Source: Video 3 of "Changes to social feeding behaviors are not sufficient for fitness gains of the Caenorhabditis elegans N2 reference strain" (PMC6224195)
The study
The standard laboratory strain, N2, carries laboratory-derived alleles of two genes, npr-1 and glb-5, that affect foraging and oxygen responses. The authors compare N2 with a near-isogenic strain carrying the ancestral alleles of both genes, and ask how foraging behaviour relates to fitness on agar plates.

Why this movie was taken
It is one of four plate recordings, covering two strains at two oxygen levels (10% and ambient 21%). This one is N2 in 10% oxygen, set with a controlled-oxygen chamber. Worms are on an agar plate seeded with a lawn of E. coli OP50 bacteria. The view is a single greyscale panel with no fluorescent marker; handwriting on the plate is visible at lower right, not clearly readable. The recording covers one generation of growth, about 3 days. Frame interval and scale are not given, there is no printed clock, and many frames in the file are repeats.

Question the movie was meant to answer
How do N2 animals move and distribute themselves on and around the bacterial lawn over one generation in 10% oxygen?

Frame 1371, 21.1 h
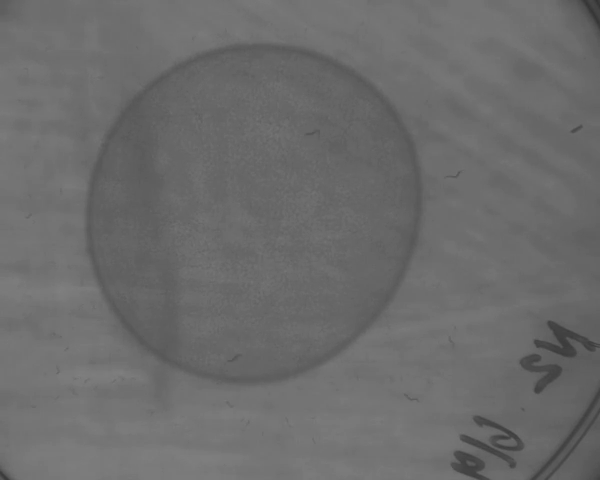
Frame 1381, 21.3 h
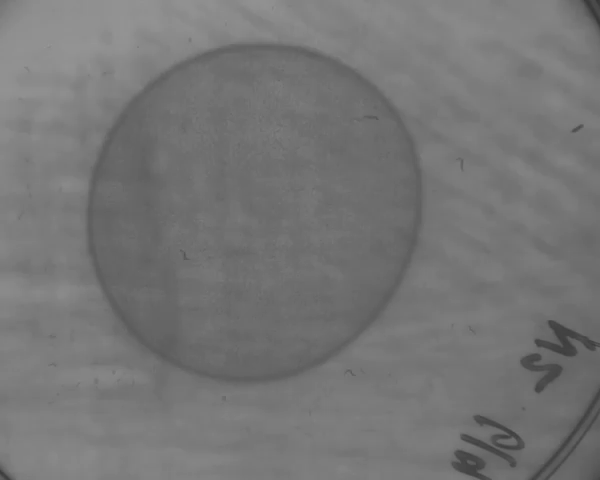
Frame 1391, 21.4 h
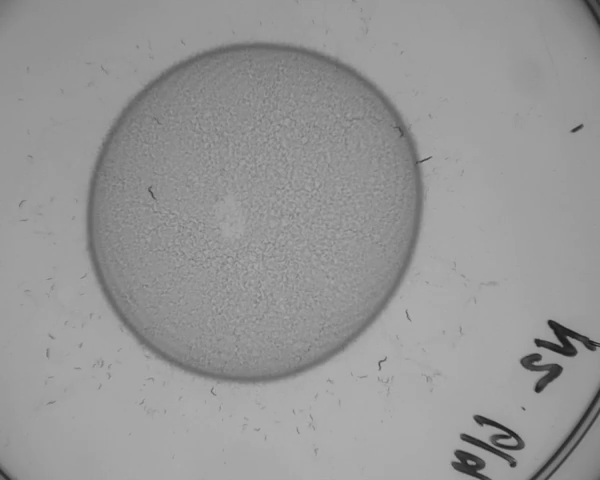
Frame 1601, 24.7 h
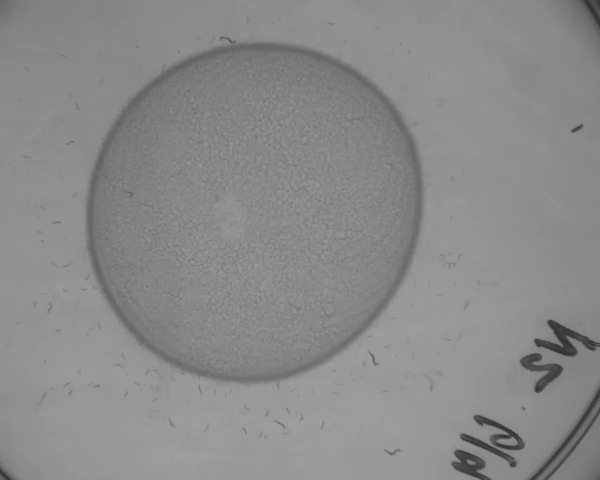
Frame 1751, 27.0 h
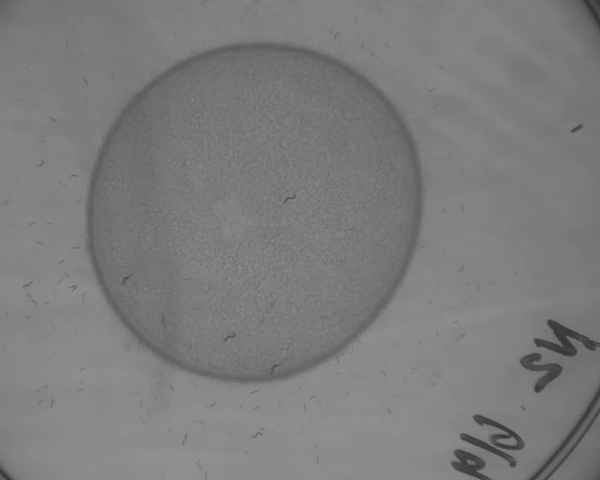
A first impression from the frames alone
Hatchling-sized bodies stay in the same small off-food patches for at least 7 h, beside an apparently full lawn. Seen: from 21.4 h to 28.8 h at least three loose groups of small bodies keep nearly the same positions on the agar, although individual shapes within them change. They loosen by about 33-35 h. Adults were seen on bare agar in this general region earlier (10.3 h, 20.6-21.1 h). Known: hatchlings need food to grow, and larvae can crawl several adult lengths in far less than 7 h. Inference: the groups may mark off-food egg-laying sites, with larvae held there by bacteria carried out by adults, or hatchlings may be poor at finding a lawn a few adult lengths away. The later loosening could be a switch to wider roaming with growth or when micro-food runs out. Note 9 dropped the lingering idea because one group spread, but the earlier stability still needs explaining. Fixed tracks or eggshells could make up part of each patch.

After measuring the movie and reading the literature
Hatchlings linger on faint trails outside the lawn
On both plates of the standard laboratory worm filmed, larvae outside a full lawn gather on faint branching trails, probably bacteria smeared out by adults; on the plate at issue their pattern lasts about 8-10 hours and is lost as the trails fade.

Two links in the story fail or lack a test. Trails visited more by larvae did not fade more (Video 3 rho -0.06; Video 4 rho 0.35, p=0.10). Adults were not seen on trails more than chance in any of three movies. What the trails are made of, where eggs lay and whether larvae fed cannot be read from these files.

The observation itself holds. With fixed marks subtracted, the arrangement of about 100 moving larvae around the lawn resembles itself for 8-10 h (r=0.55 falling to 0.28 by 29-31 h; rotation null about 0.11) and is lost by 33-35 h.

The places are not plain agar. Temporal medians show a web of thin dark lines reaching out from the lawn, nearly absent at 0-2 h, distinct at 21.5-23 h and gone at 40-42 h. Larvae are 2.95 times denser on these lines than at the same distance elsewhere at 23-26 h, and 1.33 times at 32-35 h; 0 of 33 rotated webs match. So the first reader's guess, that carried-out bacteria hold the larvae, fits better than poor lawn-finding, but is not proven.

Other movies: 1 of 3 repeats it. In N2 at 21% oxygen, trails present before larvae later carry them: with the mask drawn while 0.54 bodies per frame are off the lawn, enrichment at 29-32 h is 2.3-2.9 times and 0 of 69 rotations match, though there is none at 23-26 h and little at 32-35 h. Trail contrast there rises and then falls. In the social strain at 21% oxygen almost no larvae are outside and the trails keep darkening. This fits grazing, but the plates differ in strain and in timing, and the local test does not support it. Video 1 has larvae outside but its plate moved and no link was shown.

Seen: larvae gather on trails in 2 of 2 N2 plates. Untested: bacteria, maternal origin, feeding, and exhaustion as the reason for leaving; growth or faster roaming would explain the loosening equally well. Larvae in the lawn are invisible early, so those outside may be a minority.

The source paper's passages and Figs 2, 3 and 6 do not report this. The nearest paper opened, PMC10335835, already reports bacterial streaks left by adults driven out by predators, growing within 20 h, and egg laying drawn off the lawn by streaks. What remains is that larvae hold to such trails for hours without predators beside a full lawn: a modest new case, perhaps familiar to worm keepers. Fluorescent OP50 with faster imaging, or non-growing bacteria, would decide.

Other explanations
1) Debris or fixed tracks only, no living larvae: rejected (about 3%); the moving bodies alone keep the pattern. 
2) Chance turnover of randomly spread larvae: rejected by rotation nulls in Video 3. 
3) Crawl grooves rather than bacteria (about 15%): larva-made grooves are unlikely since trails precede larvae in Video 4 and darken for over 20 h without them in Video 2. Adult-made grooves fit the darkening less well but are not excluded; the missing local-depletion link fits this rival as well as grazing. 
4) Egg-laying sites with slow dispersal (about 15% alone, may add to the main reading): borderline adult-larva correlation r=0.14-0.19 up to 31 h (null 95% 0.09-0.12, null maximum 0.13-0.20); eggs not visible. 
5) Hatchlings cannot find a nearby lawn (about 10% alone): no test available here. 
6) Loosening by growth or faster roaming rather than food running out: not separated, and the null local-loss tests leave it fully open.

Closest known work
Nearest, opened: PMC10335835 (eLife 2023; passages). Predator-driven exits of C. elegans leave bacterial streaks outside the lawn that grow visible by 20 h; artificial streaks raise off-lawn egg laying nearly threefold. Same: streaks outside a lawn, growth over about a day. Differs: predators, controls lacked streaks, assays kept short to limit hatching; the passages read do not follow larvae on streaks. What is left as new: larvae holding to such trails for hours beside a full lawn, without predators, in 2 of 2 N2 movies. 
PMC5579267 (Sci Rep 2017; passages opened): larvae raise N2 adult lawn-leaving over 24 h; no off-lawn larval trails in the passages read. 
PMC4445038 (abstract opening only): L1 without food disperse and aggregate after two or more days; the groups here form at once and are trail-shaped. 
PMC4136108 (abstract opening only): spread of bacteria by worms. 
A worm 'farming' paper I recall was not returned by the searches and is an unchecked lead.

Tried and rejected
Against or null: adult positions on trails, 0 of 3 movies enriched; local trail loss against larval visits, null in Video 3 (rho -0.06) and non-significant in Video 4 (rho 0.35); pre-larval Video 4 mask gives no enrichment at 23-26 h and weak at 32-35 h; original Video 4 mask loses significance at 44-51 h (7 and 18 of 69); Video 1 trail ratio 0.6-1.6 and non-significant in nearly all windows, one late exception at 44-48 h (0 of 69), with a mask spoiled by the plate shift, only faint webs after re-baselining. Hazy-epoch boxes in Video 3 are confounded by condensation. Times for Videos 1, 2 and 4 assume 72 h per file.

